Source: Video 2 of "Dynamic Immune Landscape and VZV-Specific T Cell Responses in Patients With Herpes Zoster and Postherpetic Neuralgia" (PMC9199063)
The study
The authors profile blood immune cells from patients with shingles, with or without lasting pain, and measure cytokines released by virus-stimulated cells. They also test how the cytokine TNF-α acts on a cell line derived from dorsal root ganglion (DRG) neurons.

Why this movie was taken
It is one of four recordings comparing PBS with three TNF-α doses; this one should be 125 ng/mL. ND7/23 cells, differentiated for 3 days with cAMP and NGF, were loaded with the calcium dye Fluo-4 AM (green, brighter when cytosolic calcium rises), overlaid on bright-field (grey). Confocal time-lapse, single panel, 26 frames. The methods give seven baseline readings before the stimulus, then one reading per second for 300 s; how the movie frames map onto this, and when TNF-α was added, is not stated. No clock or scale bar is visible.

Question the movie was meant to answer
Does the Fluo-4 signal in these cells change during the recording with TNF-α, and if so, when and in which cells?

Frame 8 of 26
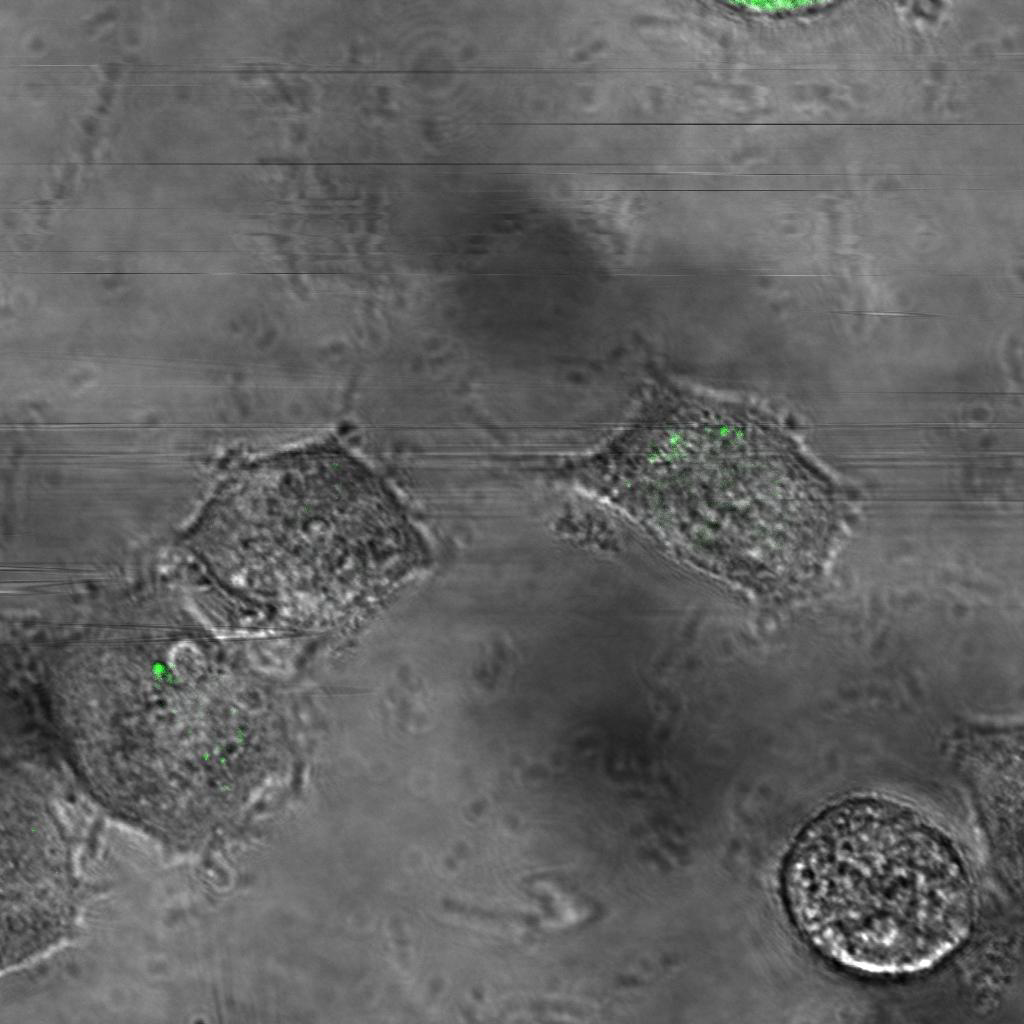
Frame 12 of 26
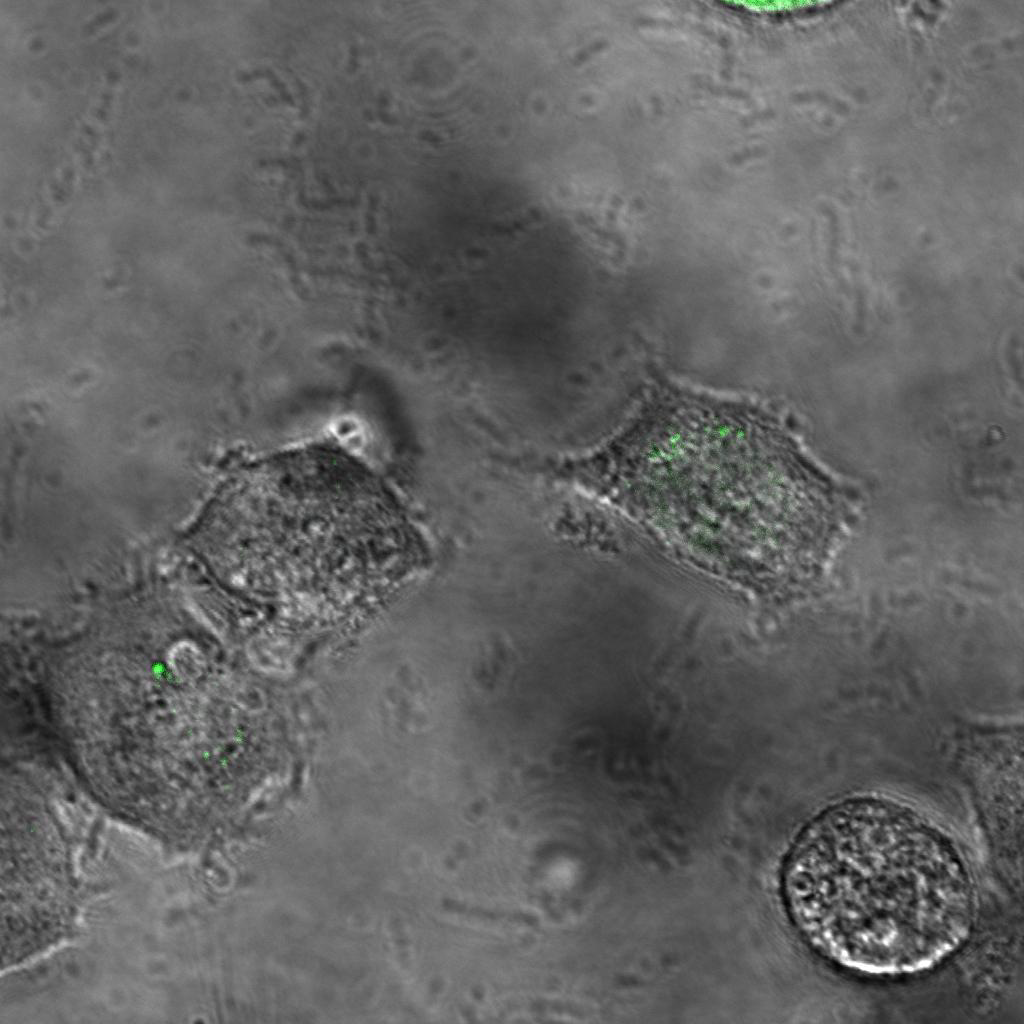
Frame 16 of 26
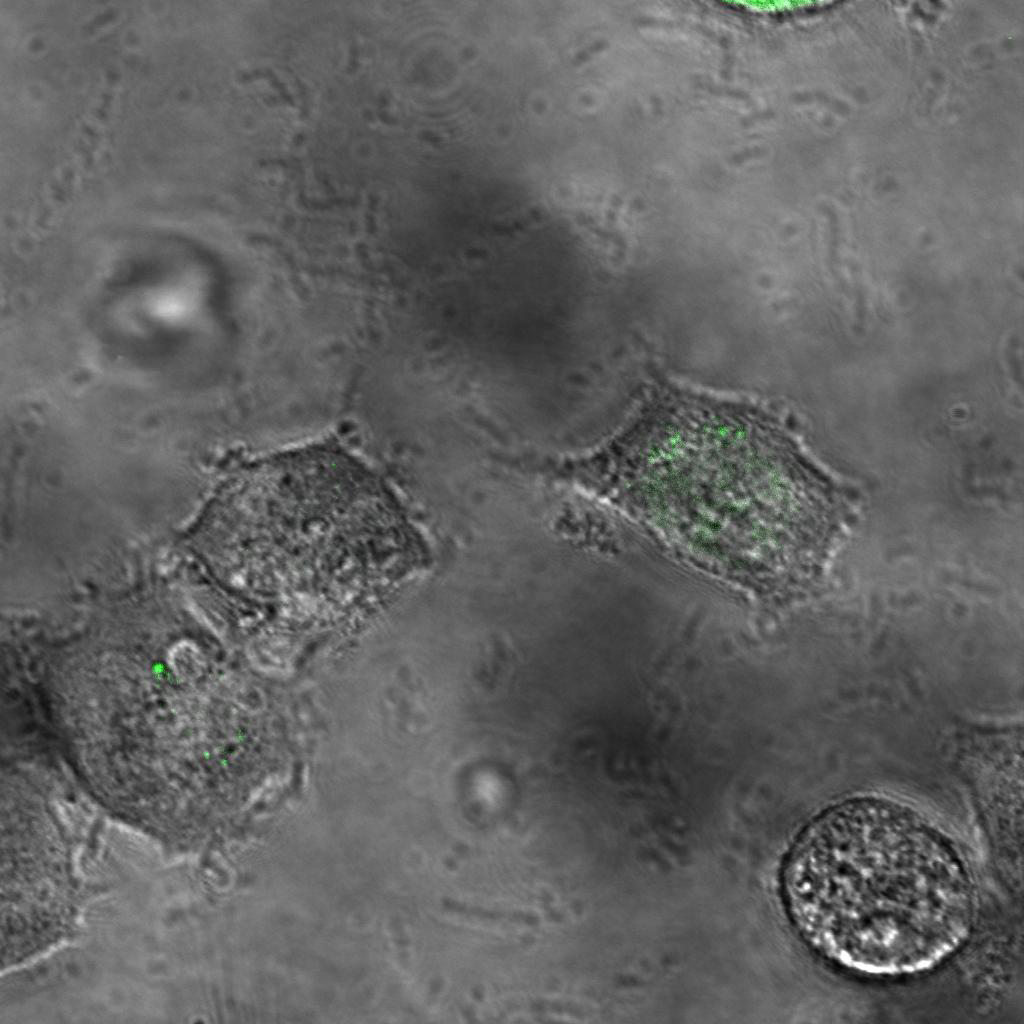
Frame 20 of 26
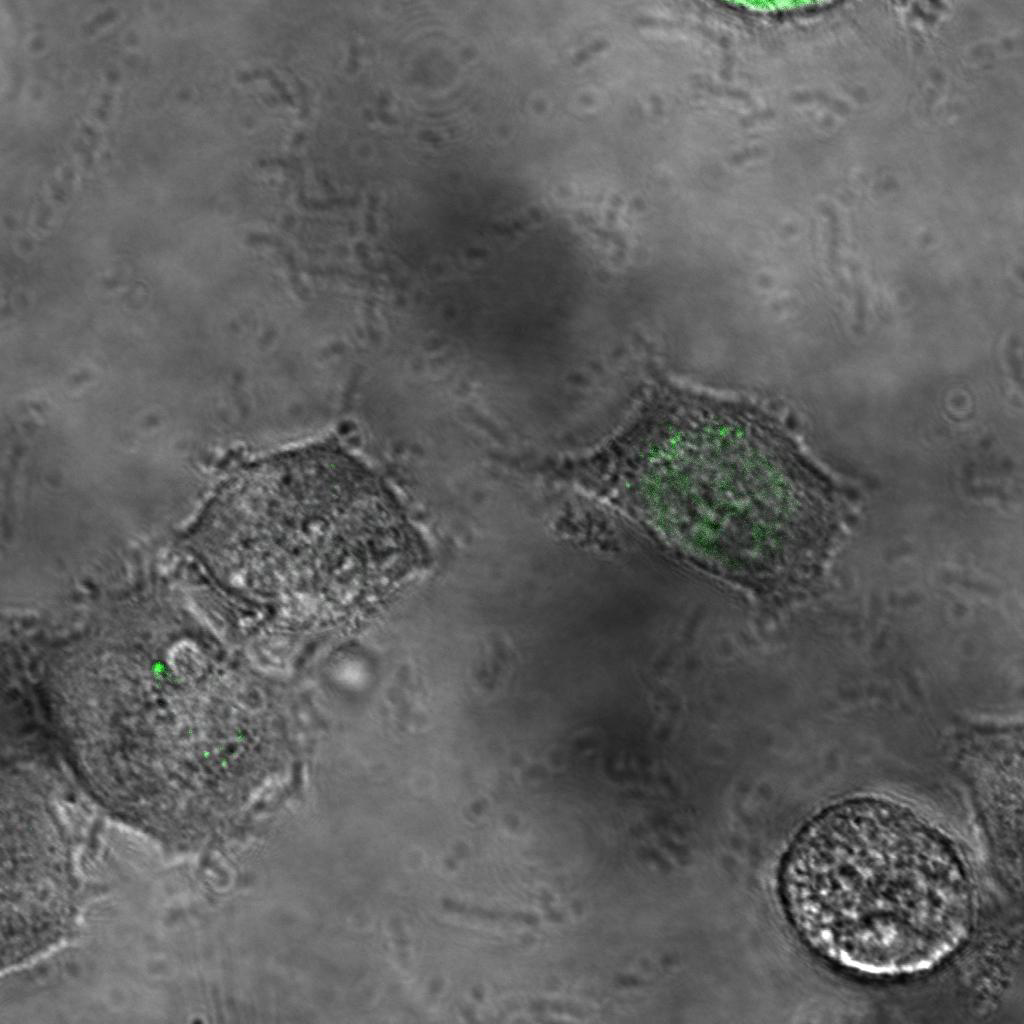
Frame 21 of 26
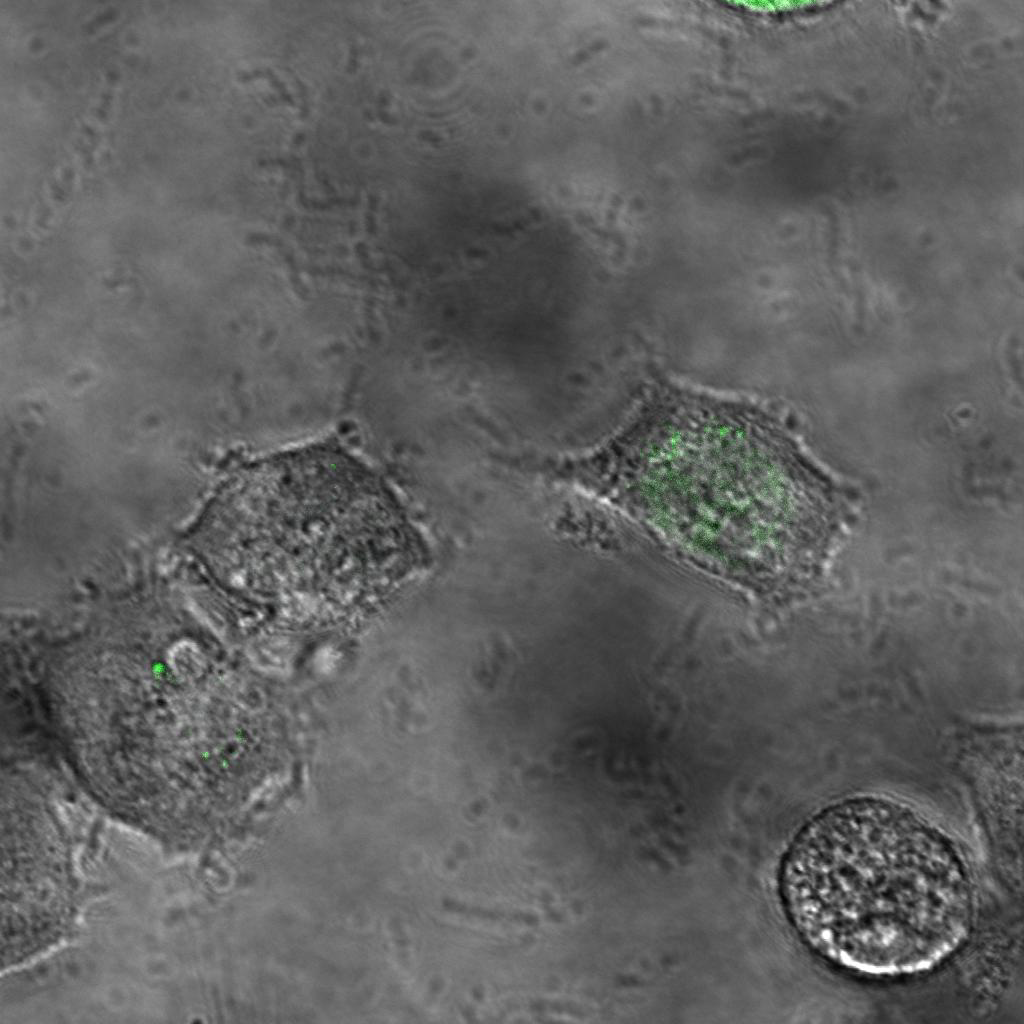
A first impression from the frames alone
Slow Fluo-4 rise fills a sharply limited oval, bordered by vesicle puncta, and spares the process and margins. Seen: specks outside the puncta appear at frame 8, thicken without a spike or wave, and by about frames 17-21 fill an oval with a fairly clear edge. The original puncta lie along one side of it; the thin margin and process stay dark. The haze is still visible in frame 24 where the floating body blocks the bright-field light, so it is real fluorescence. Established: lysosomes and Golgi often sit beside the nucleus, and nuclear Fluo-4 can look brighter than cytosolic dye at the same calcium level. Inference: the oval may be mainly nuclear signal, which would matter because nuclear calcium can control transcription in sensory neurons. The simpler alternative is the thickest part of the cell crossing the display threshold first.

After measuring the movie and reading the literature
Green oval is real; nuclear calcium signal unproven
One cell slowly brightens in an oval at its centre after the solution is added, but the display hides faint light around it, no stain shows whether the oval is the nucleus, and cells given only salt solution also slowly brighten, so a TNF-α-driven calcium signal in the nucleus is not shown.

Neither a nuclear stain nor unclipped data is available, so the nuclear reading cannot be tested directly, and the one selectivity test I could run came out against it in this cell.

What is seen: one of five cells examined in this movie slowly turns green in its centre. Haze in a fixed oval, puncta excluded, is about 1 before frame 8, 2.5 at frame 8, 12.6 at frame 21 and 9.5 at frame 26. Zones near the edge and centre rise together. It is fluorescence, because it keeps its brightness beneath the dark halo of the floating body. The oval was already faint in the first six frames, so it brightens rather than appears.

The dark margins are weak evidence. Empty background and margin are exactly zero, so faint light has been cut off. In three of three cells tested in Videos 3 and 4, only part of the later bright footprint is visible at baseline: 32%, 56% and 1%. The main Video 4 cell has a dim patch as sharply edged as this oval, then glows to its margins, then shrinks back. Against this, the hidden offset is unknown: a small subtraction from bright frames barely shrinks the footprint, and a large one is needed to halve it. The oval is also flat rather than domed, which simple thickness would not predict.

Could it be the nucleus? It is rounded and lies beside puncta. In three of three PBS cells, the zone that starts dim rises more than the punctate zone. But in this TNF-α cell the two zones rise equally, 8.3 against 8.1, on the same split; excluding puncta gives a modest lower-side excess. Bright-field shows no nuclear outline.

Is it TNF-α? The PBS cells also brighten slowly, so slow rise alone is not specific. However, none shows the step at frame 8 seen here, so PBS does not reproduce the onset. That step coincides with a bright-field change here, and all three other movies show one at frames 7-9, so focus or handling remains possible. Cause is untested.

The paper shows the oval in Figure 6B without comment and plots this dose as flat in Figures 6E and 6F. The nearest opened paper found that calcium crosses freely into the nucleus of hippocampal neurons.

Verdict: the brightening is real in one cell; nuclear identity is about 40%; TNF-α-driven nuclear-selective calcium about 3%.

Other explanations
(1) Nuclear domain sharing an ordinary whole-cell rise: about 40%, compatible with clipping. For: rounded, flat-topped, beside puncta; in 3 of 3 PBS cells the dim zone rises more than the punctate zone. Against: no stain or bright-field outline, holes about 30 px wide, no zone preference in this cell on the neutral split. (2) Thickest part crossing threshold as the main cause of shape: about 40%. For: Video 3 domed and brightness-dependent. Against: flat V2 profile; a confocal section weakens thickness effects (established). (3) Focus or handling change at addition contributing to the frame 8 step: about 40%. For: bright-field changes at frame 7-8 here and at 7-9 in 3 of 3 other movies. Against: bright-field stable in frames 9-19 while haze rises fourfold; no green step at frame 8 in 3 of 3 PBS cells. (4) Dye leaving puncta: about 10%; puncta here do not dim as haze rises, though the cap dims early in 3 of 3 PBS cells. (5) TNF-α-caused, nucleus-selective calcium: about 3%. For: the frame 8 step is absent in PBS. Against: one cell of five, no zone selectivity, paper scores the dose as flat. (6) Bright-field or compression artefact: under 3%, rejected by the occlusion test; fine mesh may be compression.

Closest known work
Nearest opened: PMC1950097, Fluo-4 in hippocampal neurons with a mitochondrial stain to map the nucleus; calcium crosses the nuclear border freely with equal amplitude. Same: Fluo-4 signal in neuronal nucleus. Differs: nucleus identified, no nuclear preference; it notes reports of nuclear insulation in neuroblastoma and sensory neurons. PMC4405540 (opened): Fluo-4 AM nuclear and cytosolic transients in cardiomyocytes, with a warning that conventional dyes mix compartments; differs in cell type and targeted sensors. PMC10705675 (opened): slow store-operated entry raises Fluo-4 in nucleus and cytosol of cardiomyocytes, with pharmacology. PMC8467696 (opening only): nuclear-targeted sensor. What is left as new: only an undescribed oval in one ND7/23 cell, with no proven compartment. Searches on TNF-α with ND7/23 or DRG calcium gave no nuclear match.

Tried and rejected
Edge sharpness as proof of a nucleus: dim Video 3 and 4 cells have the same edge. Bright-field artefact: rejected by occlusion. Drift: under 1 px. Global gain change: left lower cell falls 0.97 to 0.38 while the oval rises. Bright-field nuclear outline: none found. Area plateau in frames 17-23 as a fixed compartment: intensity varies too little to test. Hand-placed PBS circles overstated the contrast in the left cell (4.3 to 16.8 v 11.2 to 12.7, a check, against +7.7 v +5.9 on the neutral split), so the split is used instead. Earlier idea that PBS reproduces this pattern: narrowed, since no PBS cell shows the frame 8 step or a sharp small oval.

